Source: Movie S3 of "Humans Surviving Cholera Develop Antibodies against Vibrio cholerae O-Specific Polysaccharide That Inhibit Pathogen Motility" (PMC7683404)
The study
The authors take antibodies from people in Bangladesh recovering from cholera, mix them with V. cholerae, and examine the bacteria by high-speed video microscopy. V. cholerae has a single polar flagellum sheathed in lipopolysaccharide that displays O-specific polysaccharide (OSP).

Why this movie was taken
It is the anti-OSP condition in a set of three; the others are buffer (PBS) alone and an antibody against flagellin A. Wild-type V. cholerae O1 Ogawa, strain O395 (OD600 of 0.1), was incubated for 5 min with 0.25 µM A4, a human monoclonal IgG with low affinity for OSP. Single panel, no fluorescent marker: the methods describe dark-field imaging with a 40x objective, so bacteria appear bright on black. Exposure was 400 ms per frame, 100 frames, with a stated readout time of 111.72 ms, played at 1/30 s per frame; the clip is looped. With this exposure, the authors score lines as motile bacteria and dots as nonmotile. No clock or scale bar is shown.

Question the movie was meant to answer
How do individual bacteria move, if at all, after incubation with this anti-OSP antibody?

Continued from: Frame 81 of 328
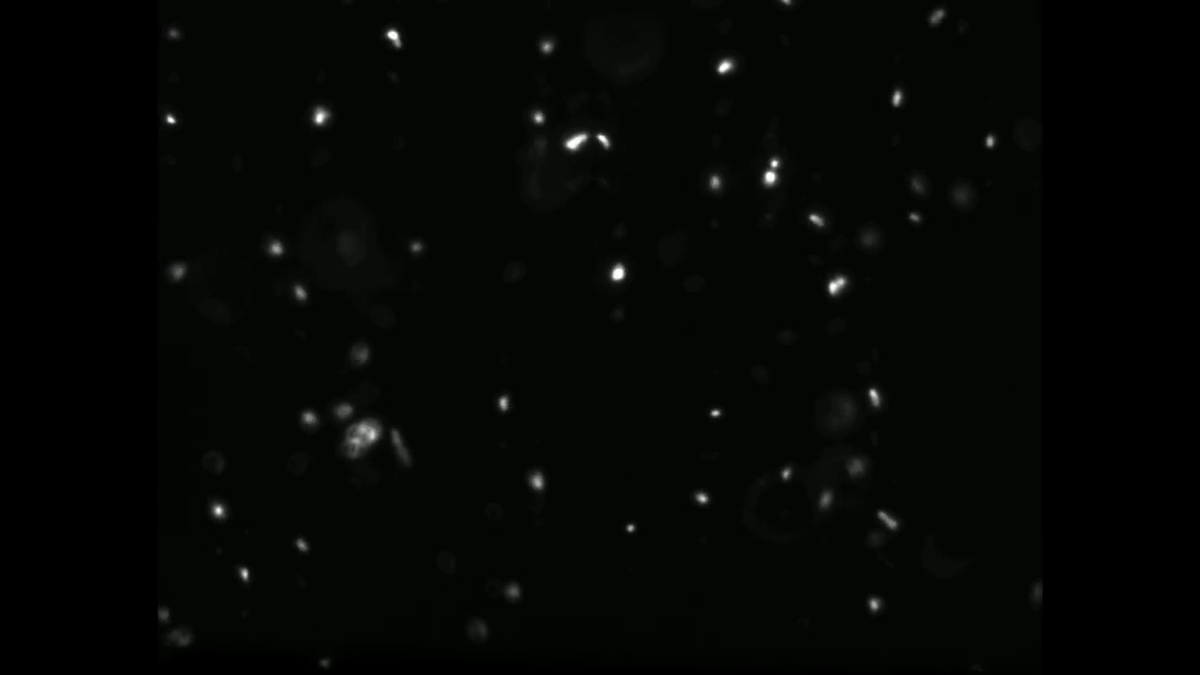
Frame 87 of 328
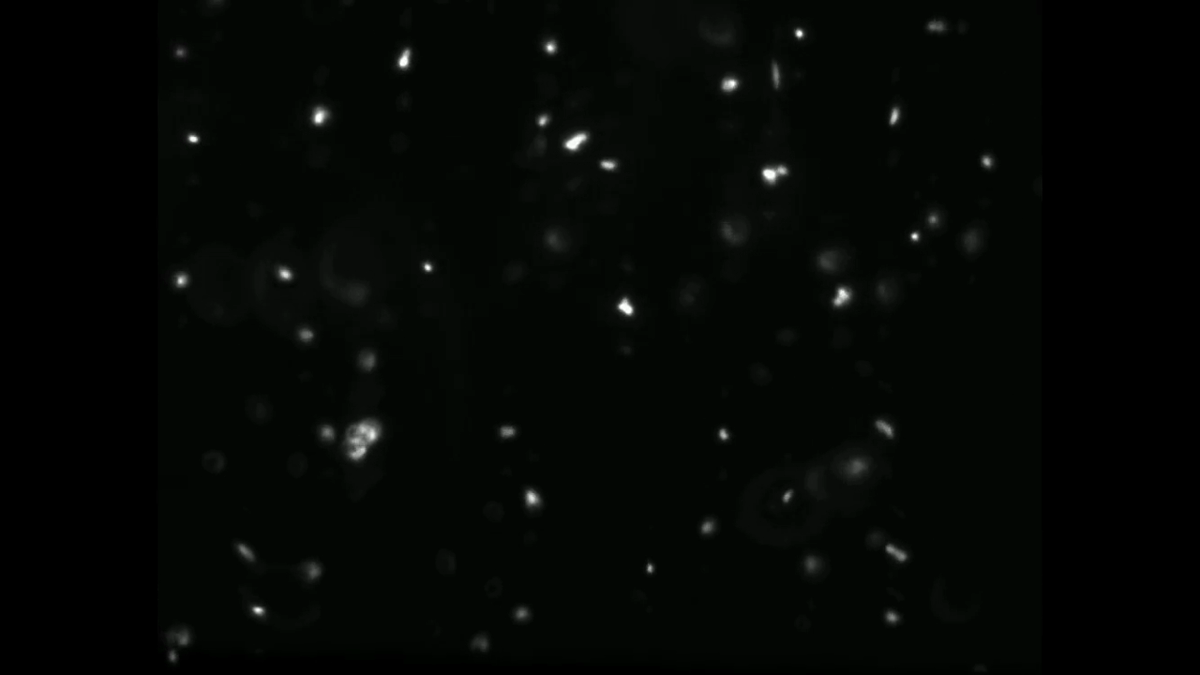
A sustained run shows that at least one flagellum still turns freely after A4. Starting near the cells upstream of the aggregate, one swimmer leaves four connecting tracks in about 2 s, most of them six or seven cell lengths long. It passes a bright drifter without catching on it, bends round against the drift, then probably leaves focus as a broad, faint band. Its mostly one-sided turn fits steady rotation better than a flick; in other work, this species' runs curve when it swims along the chamber surface (PMC8478464).

The aggregate does not visibly hold its swimmer. Tracks beside its downstream side lengthen, move off and vanish, then one touches its upstream side before a blur appears beyond. If this is one cell, it passed over or around, which weakens my trapping idea. Meanwhile a passive drifter slides into the aggregate's image from upstream, bringing cells within reach of A4 bridging.

Elsewhere, flow dominates. The small cell swings from upstream of its bright neighbour to alongside it at nearly constant spacing. An A4 link or sliding past in contact would fit; only continued attachment would favour linkage. The longer-lived possible pair keeps turning as one compact, two-lobed body. The rod beside the fixed cell drifts clear.

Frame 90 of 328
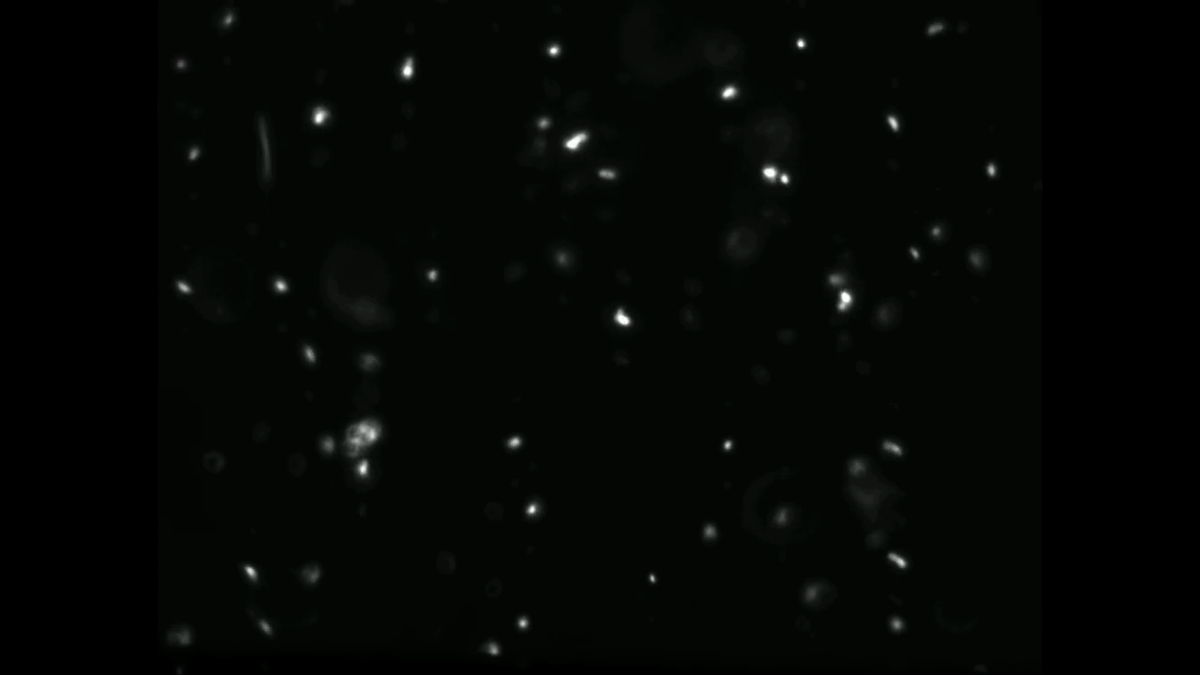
At least three flagella probably still drive A4-treated cells over this roughly 1.5 s, while flow carries most others. Upstream of the aggregate, a broad, faint disc becomes a band and then a sharp, gently curved track about five cell lengths long, running against the drift. One swimmer evidently came into focus, so its earlier faintness reflected depth rather than weak propulsion. Another, upstream of the bright cell and its small neighbour, goes from a thin streak to a slowly drifting disc, so it left focus and may have slowed. A third passes from smear to short streak and back, as a swimmer turning or crossing focus would.

A bright rod emerges from the aggregate's downstream side, moving with the flow. It is probably the drifter that slid into the aggregate's image from upstream a few seconds earlier, so it passed over or along the clump and any contact did not hold it.

The small cell keeps sliding round its bright neighbour and a narrow gap appears, which favours flow past it over a rigid A4 link. A blurred cell also closes on the slowly drifting possible A4-linked pair, whose two lobes still turn together, without demonstrated joining.

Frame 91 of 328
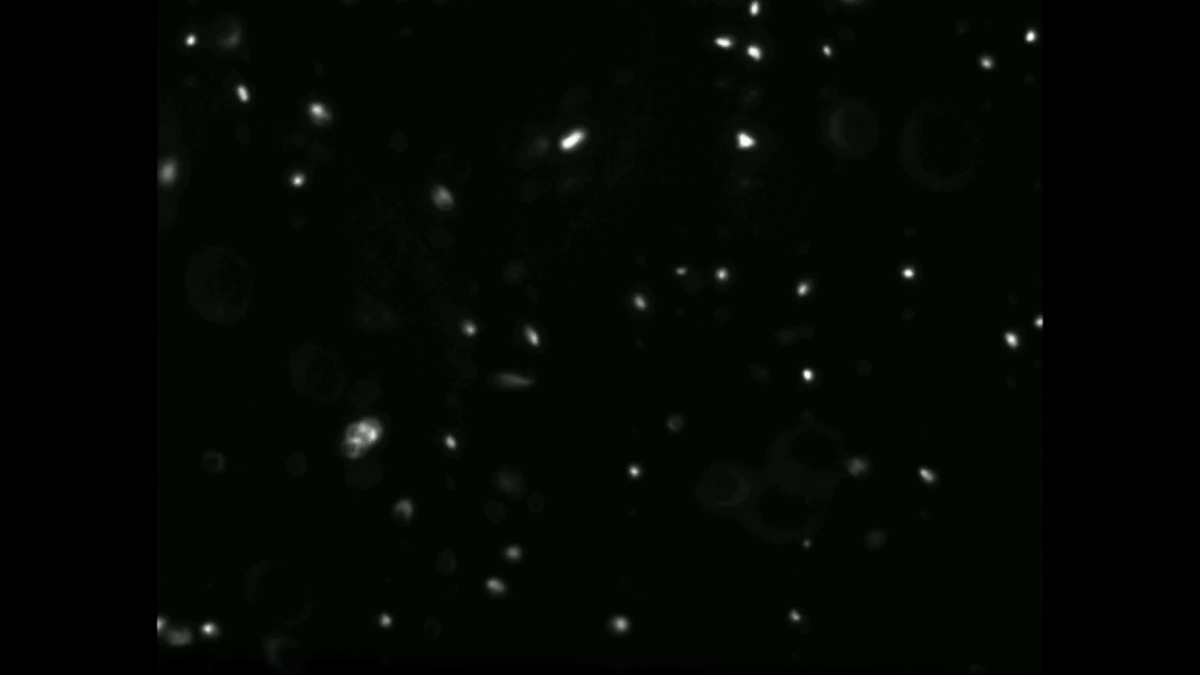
The bacteria almost certainly did not make this jump: the looped recording has returned to its start. Nearly every drifter is replaced at once, without the tracks or gradual shift that swimming or flow would leave, and the short-streak cell near the aggregate from the opening is back. Later swimmers should therefore not be counted as new evidence that flagella recovered or resisted A4.

The seam does allow a comparison of beginning and end, about 51 s apart at the stated timing. The aggregate and the bright pivoting rod occupy the same places at both times, which supports firm attachment to the glass. The aggregate has a similar outline, with only a few separate cells beside it at the end, so A4 produced no obvious growth of this clump even as flow carried bacteria past. Flow carried many cells out of the field, but at least six free drifters can be followed from start to end without ever drawing a track, so their lack of propulsion lasts for the whole recording.

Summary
V. cholerae* swims by rotating one polar flagellum. Its sheath displays OSP, so bivalent A4 could link sheath to sheath, sheath to body, or cell to cell. After five minutes with A4, most bacteria are already unpropelled at 0 s. Through about 51 s they are carried in a shared direction at unequal speeds, probably by flow that is slower near the glass, and turn as Brownian rotation or shear would make them. At least six free cells can be followed throughout without swimming. A minority keeps swimming: one draws a long curved track at about 7 s, another runs against the drift near 10–11 s, and another bends through connected tracks near 46–48 s. At about 8 s one swimmer stops within a single exposure and then only drifts for nearly 9 s. Swimmers appear and vanish through a shallow focal plane, so fading tracks do not prove arrest. Drifting cells repeatedly meet, overlap and mostly separate, one pair stays together for over 20 s, and the fixed aggregate shows no obvious growth. At frame 91 the recording loops, so later frames add no new behaviour.

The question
The movie answers it well for how the cells move: most are passive dots or short ellipses that drift and turn (frames 1, 21, 50, 70), while a few leave swimming tracks (frames 13, 18–21, 44, 57, 67, 82–90). Compared with the companion movies the change is large: long tracks appear in only about four exposures in ten here, but several mark nearly every exposure in PBS (roughly ten-fold more or greater) and about thirteen with the anti-flagellin antibody. PBS also contains many persistent dots, so not every passive cell here was stopped by A4; it is the loss of swimmers that points to OSP binding. One recording per condition, with different flow and brightness, makes these ratios rough. The movie cannot distinguish a restrained sheath from a stopped motor. Defocus hides some swimmers.

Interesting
First, some swimmers seem hardly impaired beside passive neighbours: their longest tracks match those in PBS. About 30–60 µm/s is a rough estimate from an assumed cell length. Related anti-O-antigen antibodies arrest cells in a binary way, leaving survivors at normal speed (PMC8092325). I am confident in the mixture, less in why some cells escape. Fluorescent A4 with single-cell tracking, across doses and with an isotype control, would test this.

Second, one lone swimmer stops while free in the fluid (frames 15–32), and others turn sharply or shorten their tracks (frames 44, 58, 70). Normal reversals, flicks and movement through depth explain many of the latter. The lasting stop is more telling: untreated cells slow but were not seen to stop (PMC8478464), and another anti-OSP antibody arrests rotation without visible tethering (PMC12505965). Confidence is moderate that this is arrest, but it is a single cell, and low about its mechanism. Fast three-dimensional tracking with a labelled sheath, comparing A4 IgG, its monovalent Fab and PBS, would separate these; Fabs of related antibodies did not inhibit motility (PMC8092325).

Third, most cells are passive without visible lasting clumping, and close pairs usually separate. The exception (frames 50–90) opens a gap, closes it and then turns as one body, as a loose antibody link might. A4 arrest may thus arise within single cells, before agglutination. I am moderately sure that clumping is rare here, and less sure of the mechanism. Following fixed fields for longer, with Fab and antibody titration, would test it.

